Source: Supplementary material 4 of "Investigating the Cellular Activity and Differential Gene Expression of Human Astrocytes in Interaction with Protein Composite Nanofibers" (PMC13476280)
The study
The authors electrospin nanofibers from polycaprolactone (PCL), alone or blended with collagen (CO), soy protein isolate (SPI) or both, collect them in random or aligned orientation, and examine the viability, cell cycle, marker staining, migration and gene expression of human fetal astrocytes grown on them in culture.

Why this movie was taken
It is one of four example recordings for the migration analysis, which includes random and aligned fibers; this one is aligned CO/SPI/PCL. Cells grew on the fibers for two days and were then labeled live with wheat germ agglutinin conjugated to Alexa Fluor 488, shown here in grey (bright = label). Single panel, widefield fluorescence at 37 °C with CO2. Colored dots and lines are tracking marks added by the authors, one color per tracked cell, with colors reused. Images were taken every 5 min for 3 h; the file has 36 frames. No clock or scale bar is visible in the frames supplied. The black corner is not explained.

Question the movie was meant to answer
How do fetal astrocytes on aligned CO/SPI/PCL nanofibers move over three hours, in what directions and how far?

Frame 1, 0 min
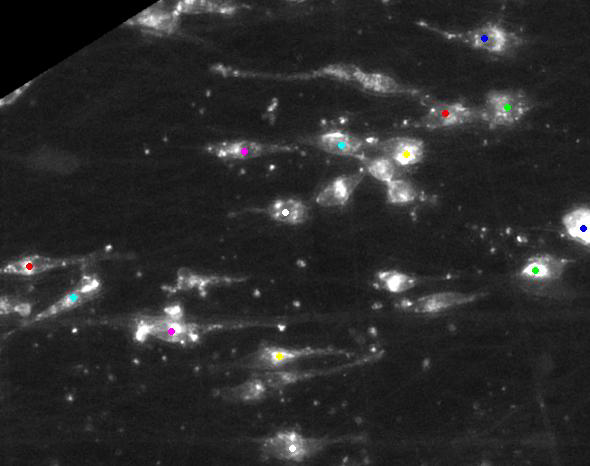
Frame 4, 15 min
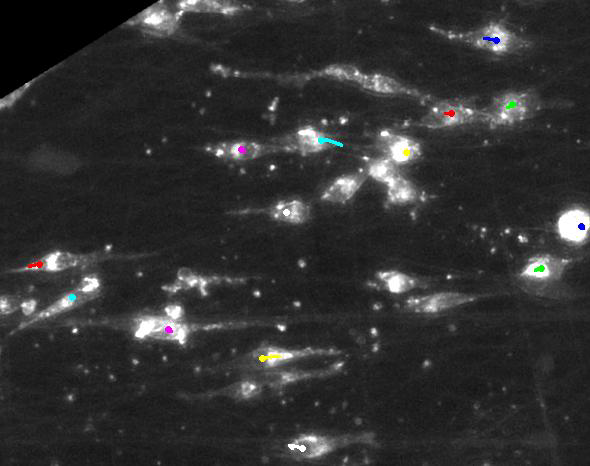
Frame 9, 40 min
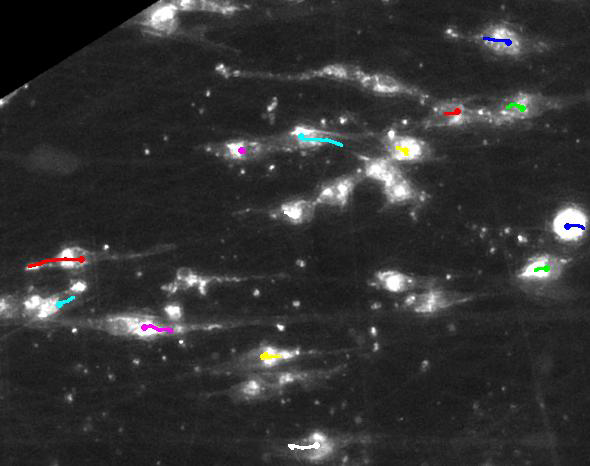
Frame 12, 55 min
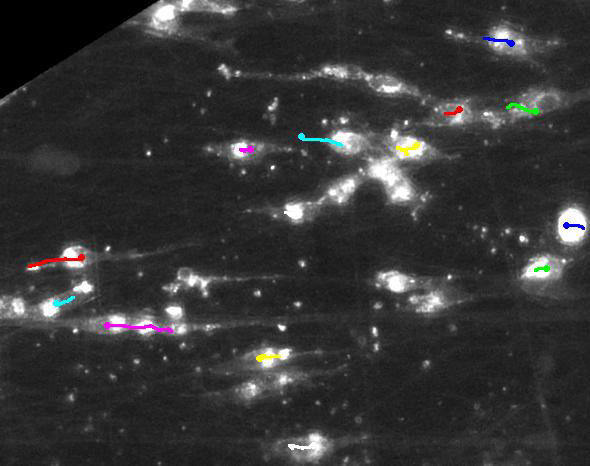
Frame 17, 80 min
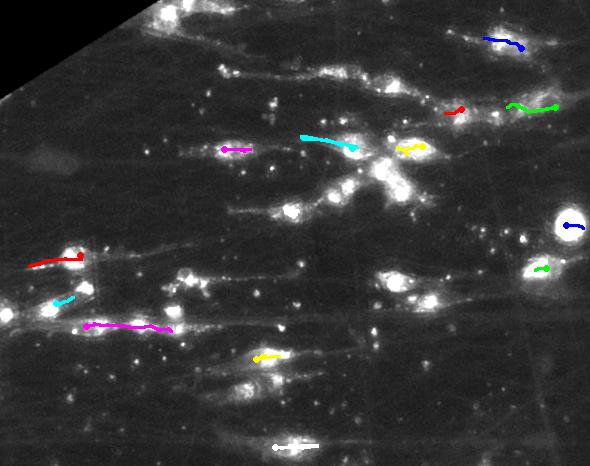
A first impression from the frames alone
The probable nucleus travels ahead of the vesicle-rich mass in gliding astrocytes. Seen: a dark or dim oval lies on the leading side of the granular label in the upper gliding cell at 50-75 min and in the cornered cell after it slims at 30 min. Established: in scratch-wounded astrocyte layers the centrosome and Golgi typically lie in front of the nucleus, while in some cells on one-dimensional tracks or fibers the centrosome is behind. Inference: if the lectin-rich mass marks Golgi and endosomes, fibers may impose a rear-organelle polarity different from the classic astrocyte assay.

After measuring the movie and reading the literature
Dim oval leads bright label in some cells
In four of six hand-inspected astrocytes crawling along fibers, a dim oval that may be the nucleus sat ahead of the brightest lectin label for part of the run, but two cells showed the opposite, 32 automatically tracked cell segments showed no overall bias, and similar mixed arrangements on line-like tracks are already published for related cells.

The claim needs a nuclear dye, organelle markers and a flat or random-fiber control. None is available here, and the tests that could be run came out against a fixed polarity.

Astrocytes at a scratch edge usually place centrosome and Golgi ahead of the nucleus, in about 65% of cells in one study. The first reader saw two cells on fibers in which a dim oval, taken as the nucleus, led the bright lectin-labeled mass, and proposed that fibers reverse this order.

The ovals are there for part of each run. The upper-right cell has a shallow dip ahead of its mass at frames 13-18, and the lower-left cell a closed dim oval 21 pixels ahead at frame 8. Two more cells agree: the red-tracked cell at frames 2-4 and the bottom white-tracked cell during its leftward run. That makes 4 of 6 hand-inspected cells, selected because they were easy to see.

The evidence against is as strong. Two of the six carry their brightest label in front. In the lower-left cell the oval was behind the mass at frame 6, and the mass later splits. In the upper-right cell the mass soon moves onto the dip. The bottom cell is the most telling: its bright mass sat on the right, in front, during its early rightward move and remained on the right after the cell turned left. The label became rearward because the cell reversed, not because the organelles took up a rear position.

A motion-signed measure gave rear bias in 3 of 7 segments here and 17 of 32 over four movies. The first version was contaminated by printed white tracks; removing them left the totals unchanged. Among strongly asymmetric segments 9 were rear and 4 front, so a mild bias remains possible. The random-fiber control is unusable: cells in the file labeled random are aligned and those in the file labeled aligned are not.

Seen, then, are dim ovals and bright masses in changing order. That the oval is the nucleus is likely but untested; that the mass is Golgi or endosomes, or that fibers set its position, is untested.

The source text read reports tracks, speeds and distances, not organelle position. Fig. 6 could not be opened. The mixed order is already published: in glioma cells on lines the centrosome lies behind the nucleus 63-66% of the time, and the Golgi is described as posterior on fiber-like tracks. Only the cell type and fiber setting would be new, and that needs markers.

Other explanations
1) Fiber-imposed rear-organelle polarity (first reader). For: 4 of 6 inspected cells for part of a run; 9 rear against 4 front among strongly asymmetric segments. Against: 2 of 6 opposite, 17 of 32 overall, the white cell did not swap sides on reversal, no valid control. About 8%. 2) Thin leading cytoplasm or another thickness effect rather than a nucleus. For: dip only 4-29% in the green cell, not found as closed by the detector. Against: closed hole in magenta (frame 8) and white (frame 24), rings by eye in red. About 20%, higher for green. 3) Bright mass is folded trailing membrane or lysosomes rather than Golgi. Compatible with the best explanation and removes the Golgi inference; untested, about 40% as the identity of the mass. 4) Overlapping cells or debris: magenta sits beside a fixed blob at x~178 and its mass splits and partly stays; about 25% for that cell. 5) Drift or saturation: not the cause. Printed tracks hide parts of cells and contaminated the first count; corrected in a check.

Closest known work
Nearest paper opened: PMC3972233 (passages). C6 and U87 glioma cells on line patterns, live nucleus and GFP-centrin; centrosome behind the nucleus 66% (C6) and 63% (U87) of the time, nucleus faster when it is behind, nucleus turning before the centrosome on reversal. Same: glial tumor cells on one-dimensional guides, nucleus often leading, mixed order. Differs: tumor lines, printed lines, true markers. PMC7500656 (passages): mammary epithelial cells on 10 um collagen lines; reports Golgi ahead in 2D culture but posterior on fiber-like patterns, with stability mattering more than side. It cites PMC2654121 and PMC6343588, which would not open. PMC5869003 (passages): scratch-wounded astrocytes, Golgi and centrosome in front in about 65%. PMC9179490 (passages): Dictyostelium centrosome behind the nucleus; distant. Left as new: only the setting, human fetal astrocytes on electrospun fibers, with no marker. No paper measuring this was found in the searches made.

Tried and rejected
First population measure and the white/purple follow-up: rejected because printed white tracks entered the masks; repeated without them. Closed-hole detection: found magenta and white, missed visible red, green and early white rings, so its misses are not counted as absence. Kymographs: useful for the split magenta mass and the white reversal; white track leaves streaks. Random-fiber control: rejected because movies 2 and 3 look swapped. Large late drift values in movie 3 are probably registration failures, as cells there move far; drift in that movie is therefore not established.

